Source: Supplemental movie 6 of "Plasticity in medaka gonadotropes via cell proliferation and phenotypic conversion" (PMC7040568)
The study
The authors use transgenic medaka fish (Oryzias latipes) to study gonadotropes, the pituitary cells that make the reproductive hormones Lh and Fsh. In teleost fish the two hormones are mostly made by separate cell types.

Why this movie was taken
It follows individual living gonadotropes in primary culture. Pituitaries from adult male tg(lhb-hrGfpII/fshb-DsRed2) fish were dissociated and plated, and Gnrh1 (gonadotropin-releasing hormone; 10 µM in the methods) was added 4 h after plating. Green (hrGfpII) reports activity of the lhb promoter and marks Lh cells; red (DsRed2) reports activity of the fshb promoter and marks Fsh cells. Other pituitary cells carry neither reporter and are not visible. Single panel, two confocal channels overlaid, 40X oil objective. The caption states 15 min between pictures, from 4 h after plating and for 72 h; the file has 127 frames, which does not fit both figures, so the real frame interval or duration is uncertain. No clock or scale bar is visible in the frames supplied.

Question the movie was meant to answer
What happens to the two reporter signals in individual cells during culture with Gnrh1?

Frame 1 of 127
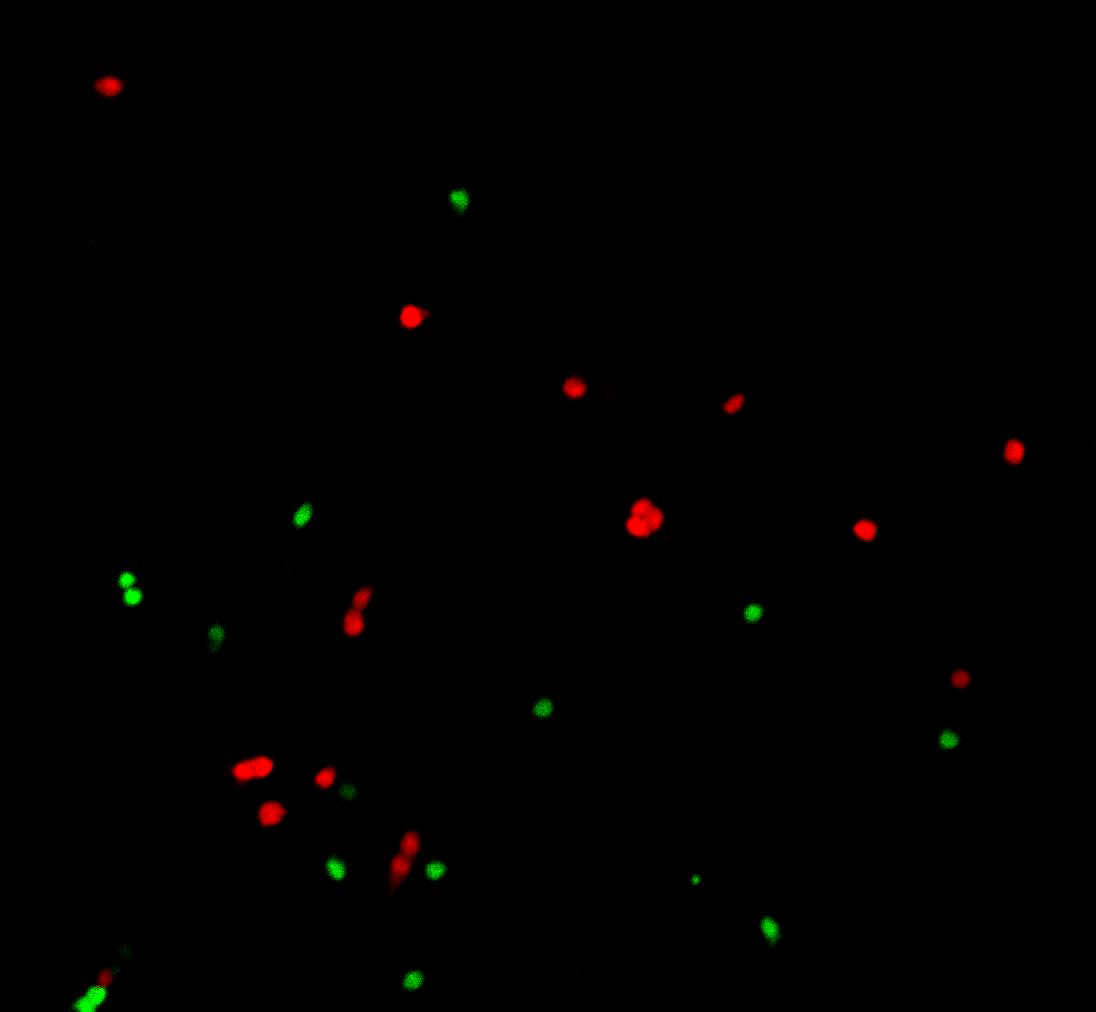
These are gonadotropes from adult male medaka pituitaries, taken out of the gland and away from the hypothalamic axons that in teleosts deliver Gnrh directly among the endocrine cells. Normally Gnrh1 acts through G-protein-coupled receptors, raising calcium and activating protein kinases, which drives hormone release and, more slowly, gonadotropin gene transcription. Here the peptide is in the medium, so any cell with a suitable receptor could respond, and signals from neighbouring pituitary cells may still contribute.

The reporters show promoter history rather than hormone release: fluorescent proteins take hours to mature and probably persist long after transcription falls. A cell that newly activates its second promoter should therefore become double-labelled before losing its first signal, whereas a cell that migrates or dies would not.

At this start the two identities look separate: every clearly labelled cell shows either the lhb or the fshb reporter, with no convincing overlap. Brightness varies widely within both types, suggesting different promoter activity or reporter accumulation, though focal height could contribute. Most cells are compact and rounded, as expected soon after dissociation, and only a few Fsh and Lh cells taper into short extensions. Several touch same-type partners, including a tight Fsh cluster; unlabelled neighbours may lie between the others.

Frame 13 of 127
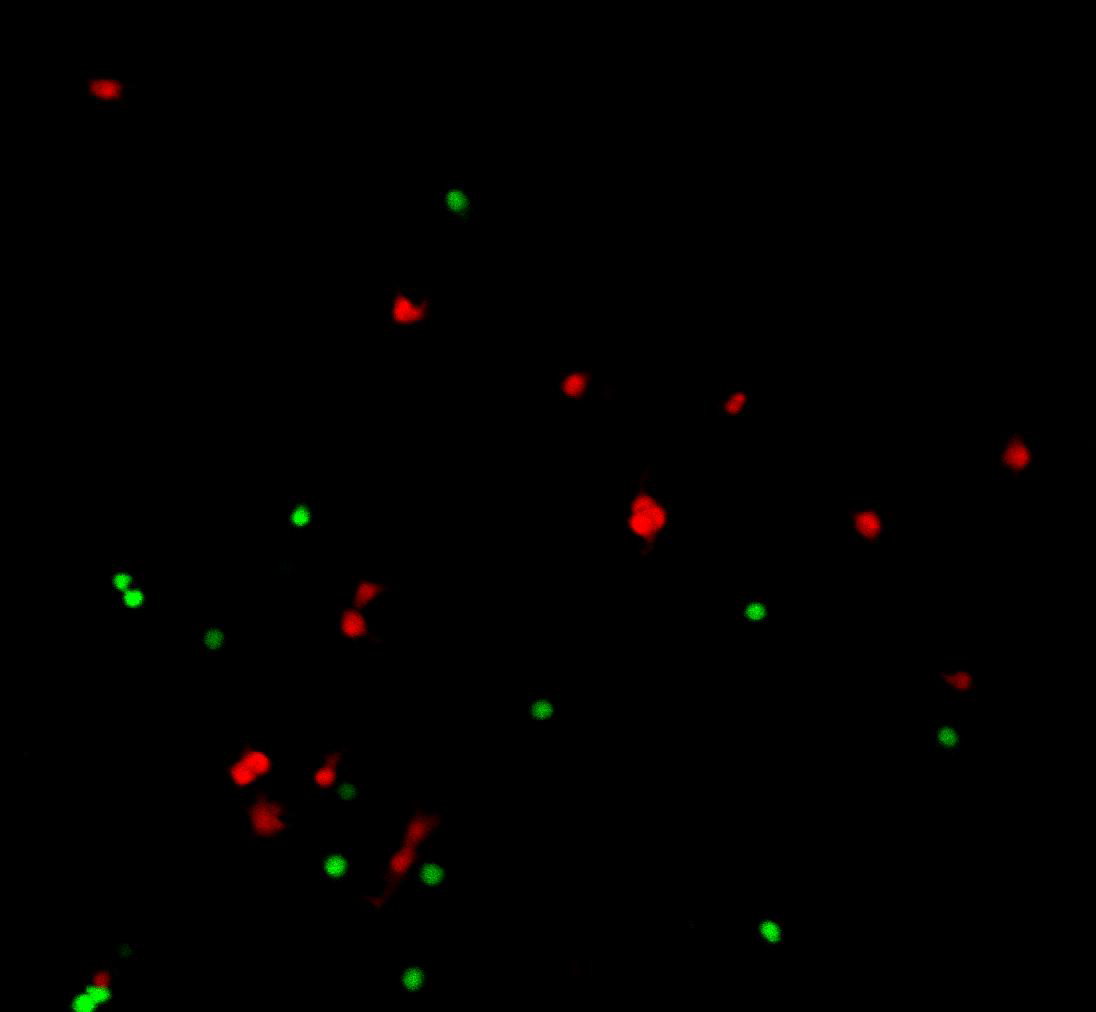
The Fsh cells are attaching and remodelling their shape, while both gonadotrope types keep their reporter identity. The lower Fsh pair lengthens a process past its neighbouring Lh cells, with the tip swelling slightly by the end; the tight Fsh cluster puts out fine extensions late in the interval, and one Fsh cell below a bright pair flattens into an irregular, lobed shape. Its dimming probably reflects thinner cytoplasm as it spreads, not fshb shutdown. Such outgrowth needs actin-driven protrusion and adhesion, but recovery from dissociation could cause it as well as Gnrh1, and no untreated cells are shown here.

Lh cells behave differently: several lose their short tapers and become rounder. Medaka Lh cells grow long extensions in other cultures, so this may be a delay rather than a fixed difference.

No cell has convincingly gained a second reporter, which is unsurprising so early given reporter maturation time. The tiny lhb-positive body vanished almost immediately and was probably a cell fragment.

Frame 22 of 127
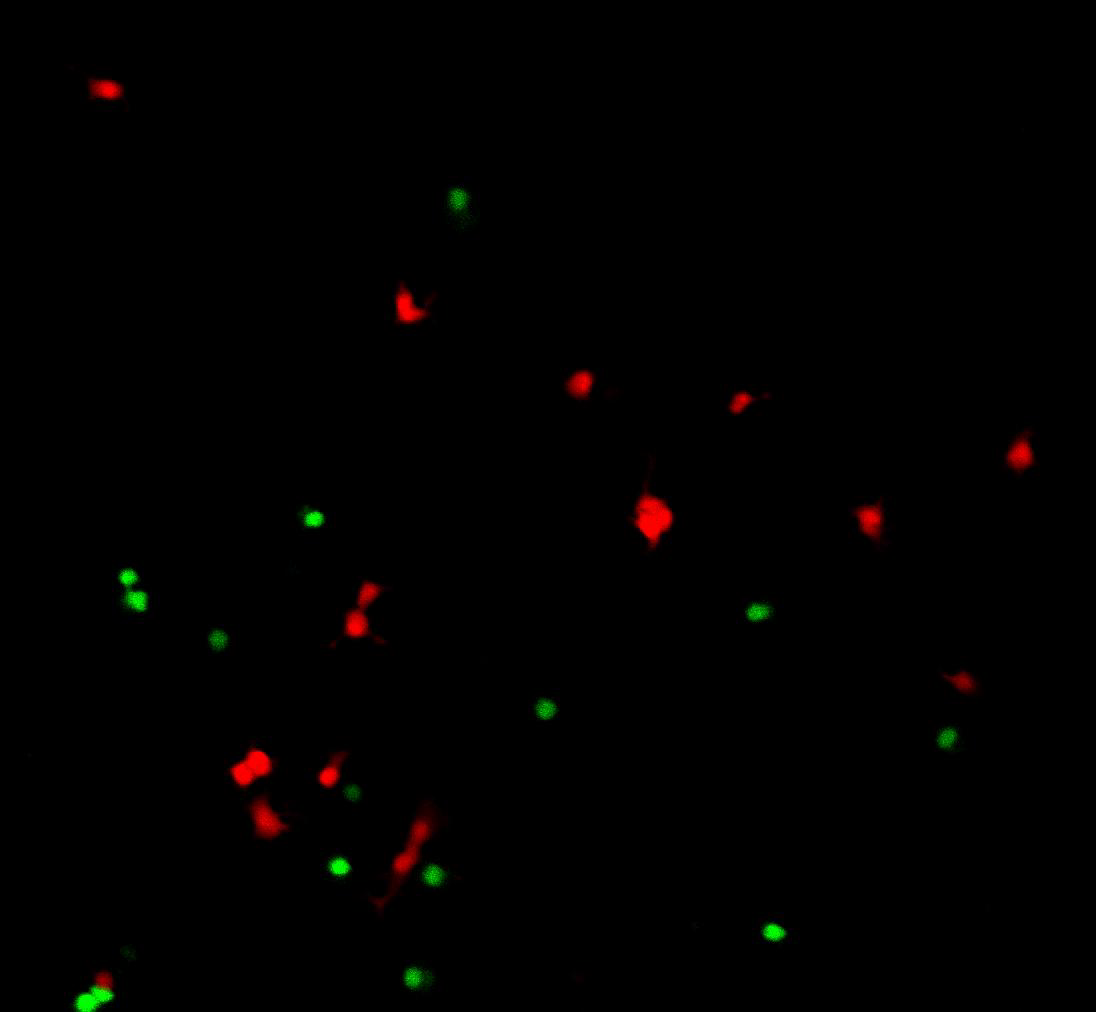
Lh cells are now beginning to spread too, which favours the earlier idea that they lag behind Fsh cells rather than being unable to reshape. The uppermost Lh cell dims as a faint skirt of cytoplasm spreads from one side, and one near the lower edge gains a similar dim lobe late in the interval. The isolated Lh cell above the Fsh pair shifts sideways at the end, leaving a weak patch behind, perhaps a trailing attachment. Most others remain compact.

Fsh cells are further along. A previously rounded one becomes angular, the small one extends a faint process with a swollen tip, and the larger cell of the mid-field pair sends fine processes to both sides. Such swellings may be growth-cone-like tips or varicosities. The lobed Fsh cell contracts into a brighter wedge, supporting shape rather than fshb shutdown as the cause of its dimming.

Reporter identities still hold: no cell is convincingly double-labelled.

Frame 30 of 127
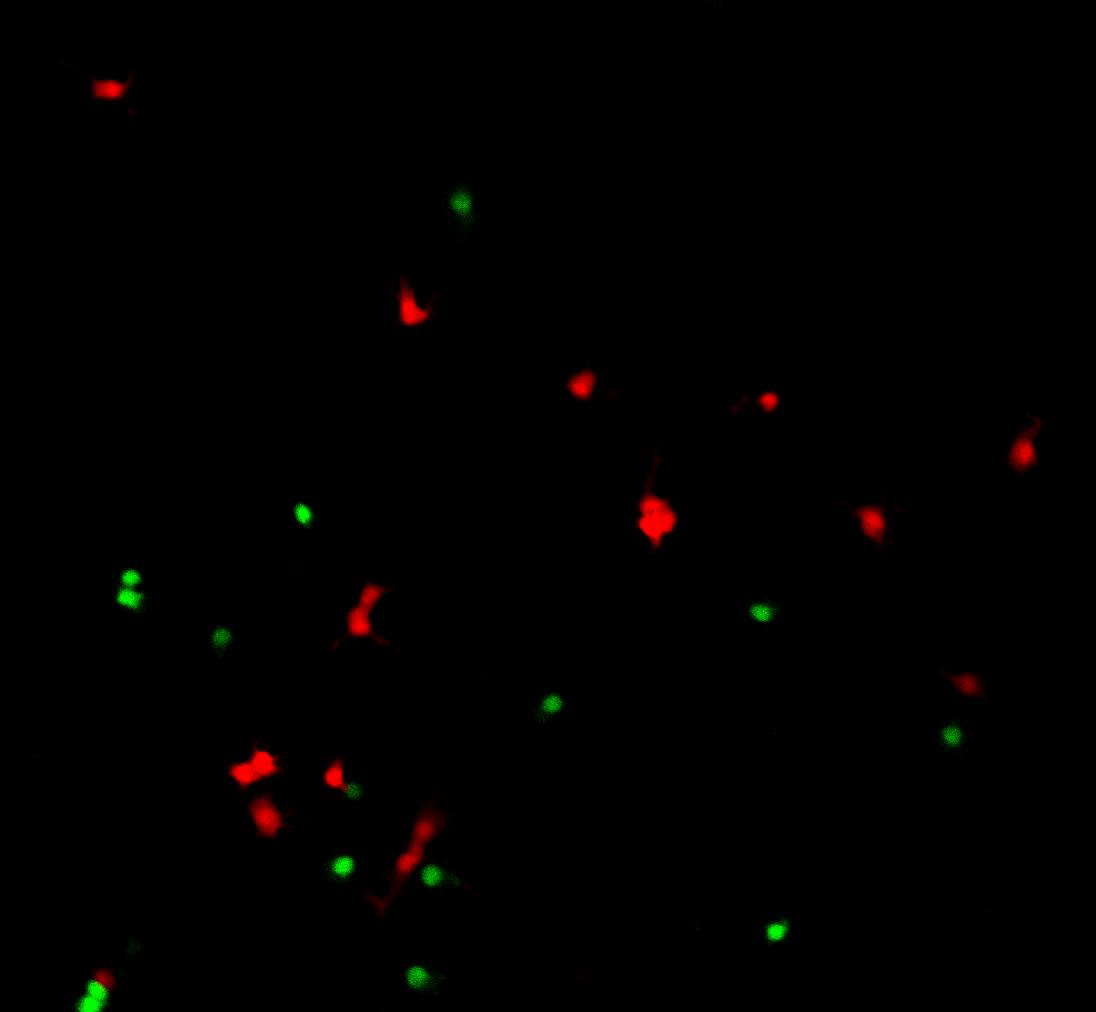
The small Fsh cell now moves its body along its own process. It first stretches toward the swollen tip, then gathers its cytoplasm there, leaving a thin trailing strand. This resembles the somal translocation of migrating neurons, probably an anchored leading tip with actomyosin contraction pulling the body forward. It favours a growth-cone-like tip over a varicosity in this cell.

Other gonadotropes are exploring their surroundings. The small Fsh cell beside the dim Lh cell withdraws its outward process and, late in the interval, reaches that neighbour instead; the touching signals probably mark contact, not double labelling. The far-right Fsh cell extends a curved process, and the Lh cell beside the lower Fsh pair sends out a faint extension, so the Lh lag continues to close.

The isolated Lh cell returned at once to its weak patch, so that earlier shift was probably rocking around an attachment rather than migration with a trailing attachment.

No cell has convincingly gained the second reporter; shape and position are changing without visible change in hormone identity.

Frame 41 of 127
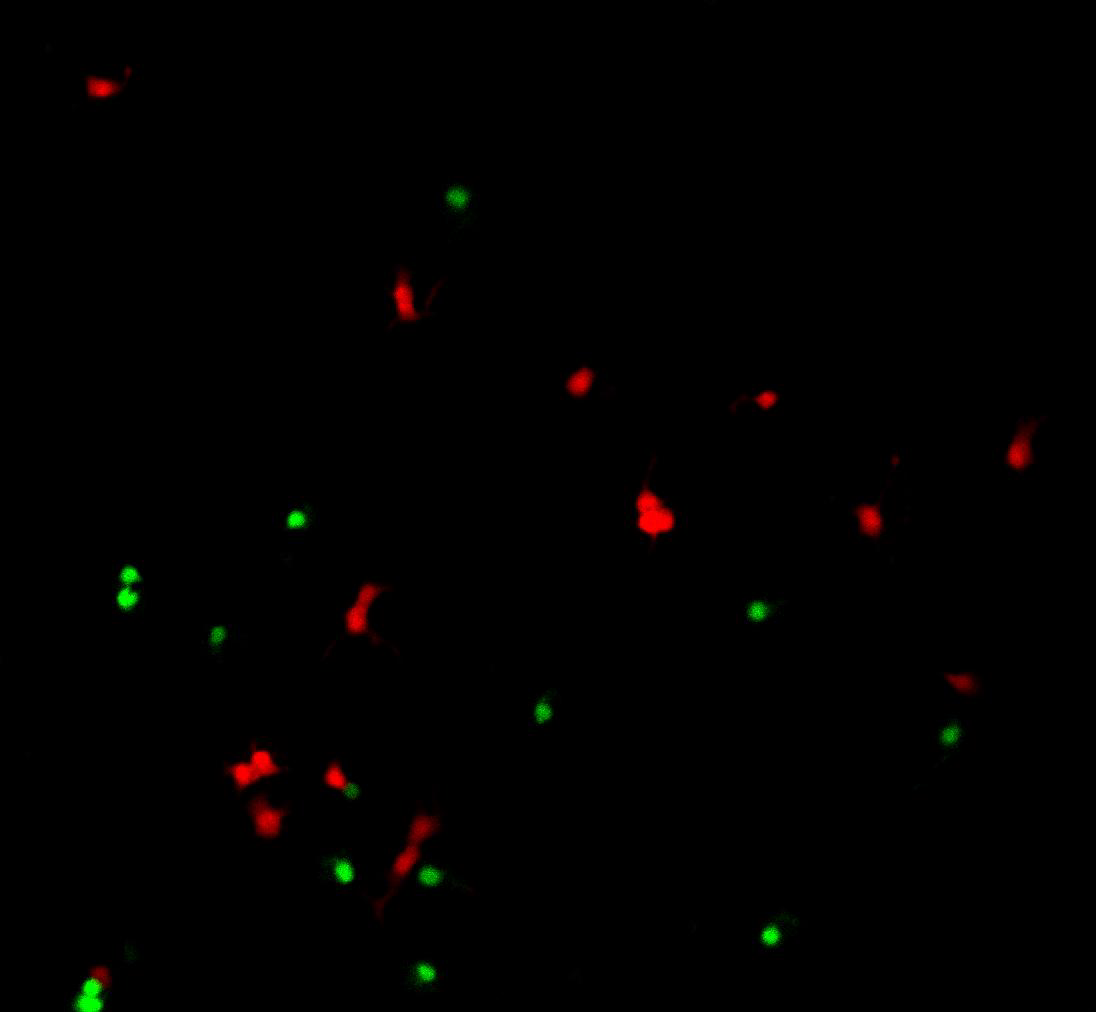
Lh cells are now clearly exploring, so the earlier lag behind Fsh cells has narrowed further. The one beside the lower Fsh pair draws its broad extension out into a thin process, and the rightmost Lh cell sends a fine strand away from its Fsh neighbour. In the central Lh cell the faint lobe disappears from one side and returns on the opposite side, while the lowest one shifts its lobe similarly. These cells are probably testing attachments with short-lived protrusions before settling on an axis.

Fsh cells keep refining longer processes: late in the interval, the cell beyond the tight cluster extends a very thin process ending in a swollen tip, and the mid-field pair's processes lengthen. The small Fsh cell that translocated stays put with its strand attached, so its migration was a single step.

Reporter identities remain separate, even where the small Fsh cell still touches its dim Lh neighbour; shape change at this stage does not require a switch in hormone identity.

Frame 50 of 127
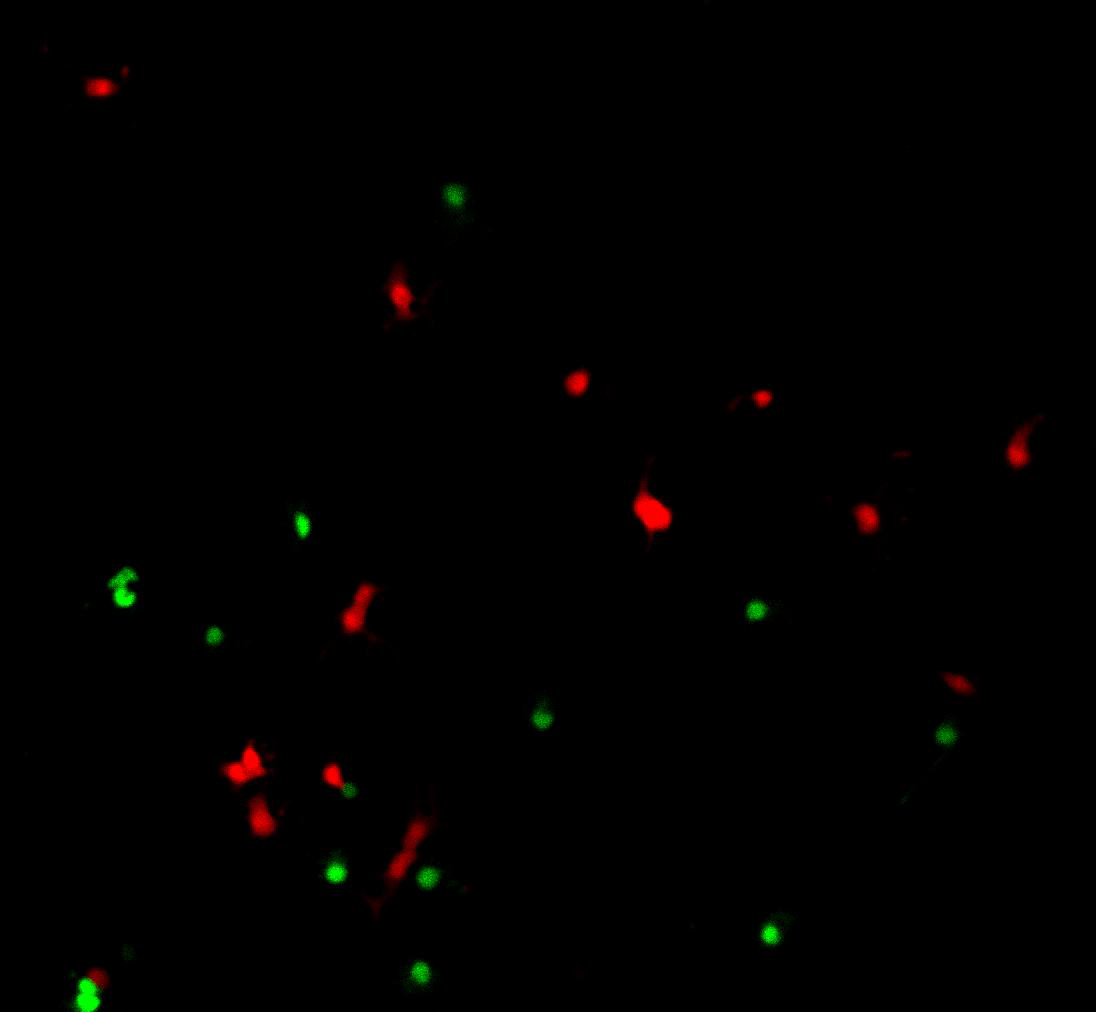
Gonadotropes are now strengthening contacts with neighbours of the same type while still revising their longer processes. The three bodies of the tight Fsh cluster draw together early in the interval and then hold a smoother joint outline, resembling compaction by cadherin adhesion and cortical tension; signal saturation may hide borders, so this is not evidence of fusion. In the leftmost Lh pair, first the lower cell and then the upper one spreads sideways, and the upper ends as a lobed arc, perhaps curving around an unlabelled cell. The isolated Lh cell above the mid-field Fsh pair elongates and edges along its new axis.

Processes remain provisional: that Fsh pair's fine extensions weaken, probably through withdrawal, while the Fsh cell beyond the cluster flattens its swollen tip sideways, favouring a growth-cone-like ending. The rightmost Lh cell's strand now ends in a similar swelling.

No cell body is convincingly double-labelled. A faint fshb speck by the tip of one Lh process is too weak to assign to that cell.

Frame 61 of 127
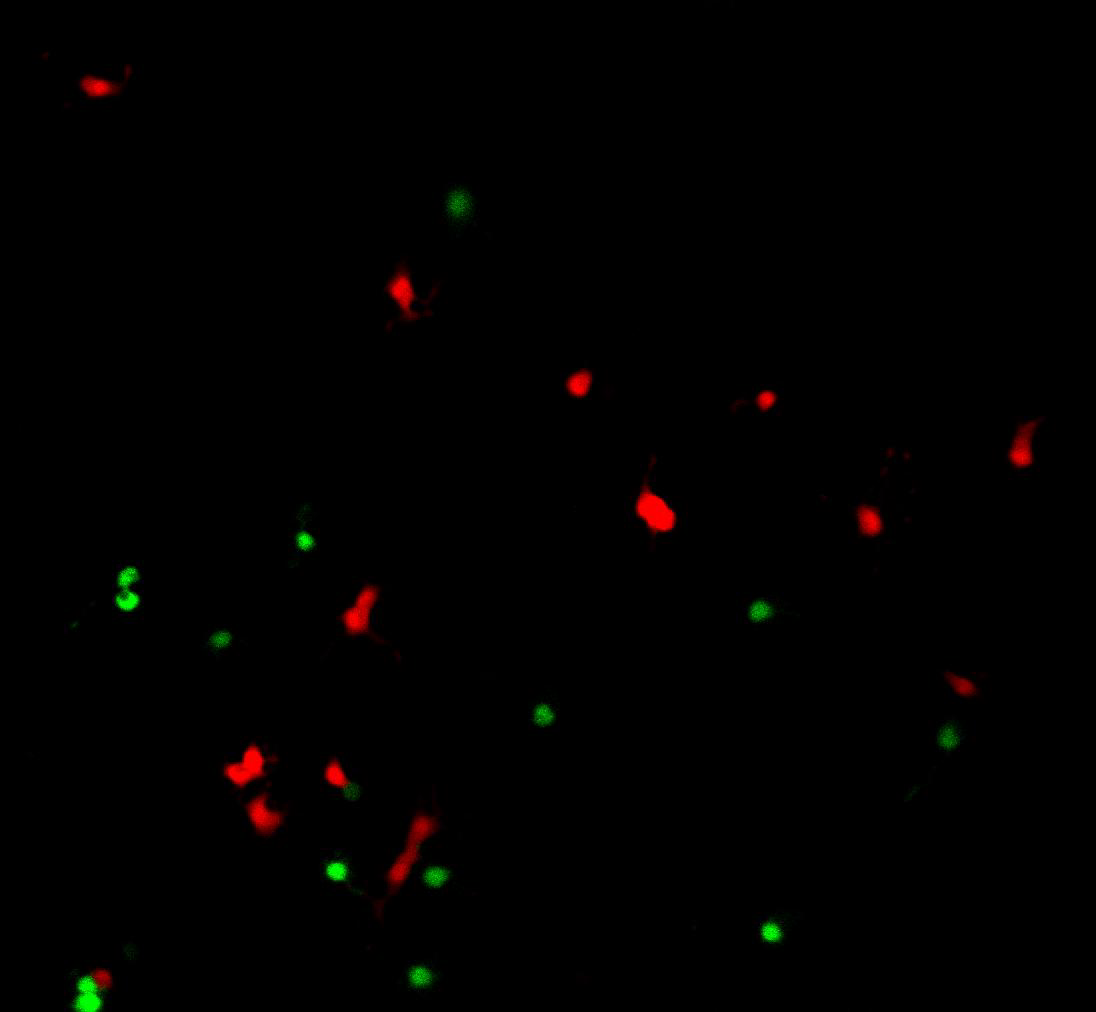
An Lh cell now moves its whole body, so this behaviour is not confined to Fsh cells. The isolated Lh cell above the mid-field Fsh pair slides toward that pair early in the interval, rounds up and then stops, leaving a dim strand behind. As in the small Fsh cell's earlier step, actomyosin contraction probably pulled the body between attachments.

Other protrusions are traded rather than simply accumulated. The mid-field Fsh pair extends a process on one side, withdraws it, then lengthens another on the opposite side. The Lh cell beside the lower Fsh pair loses its extension, while its brighter Lh neighbour sends a fine one toward that pair. In the leftmost Lh pair, the upper arc rounds up, so its earlier curve was probably transient spreading. The Fsh cell below the bright Fsh pair becomes crescent-shaped, perhaps around an unlabelled cell.

The dim Lh cell touching the small Fsh cell begins to fade over the last few frames, without losing area, so it may be leaving focus or losing its contents. The faint fshb speck has gone without its Lh neighbour gaining signal; no cell is convincingly double-labelled.

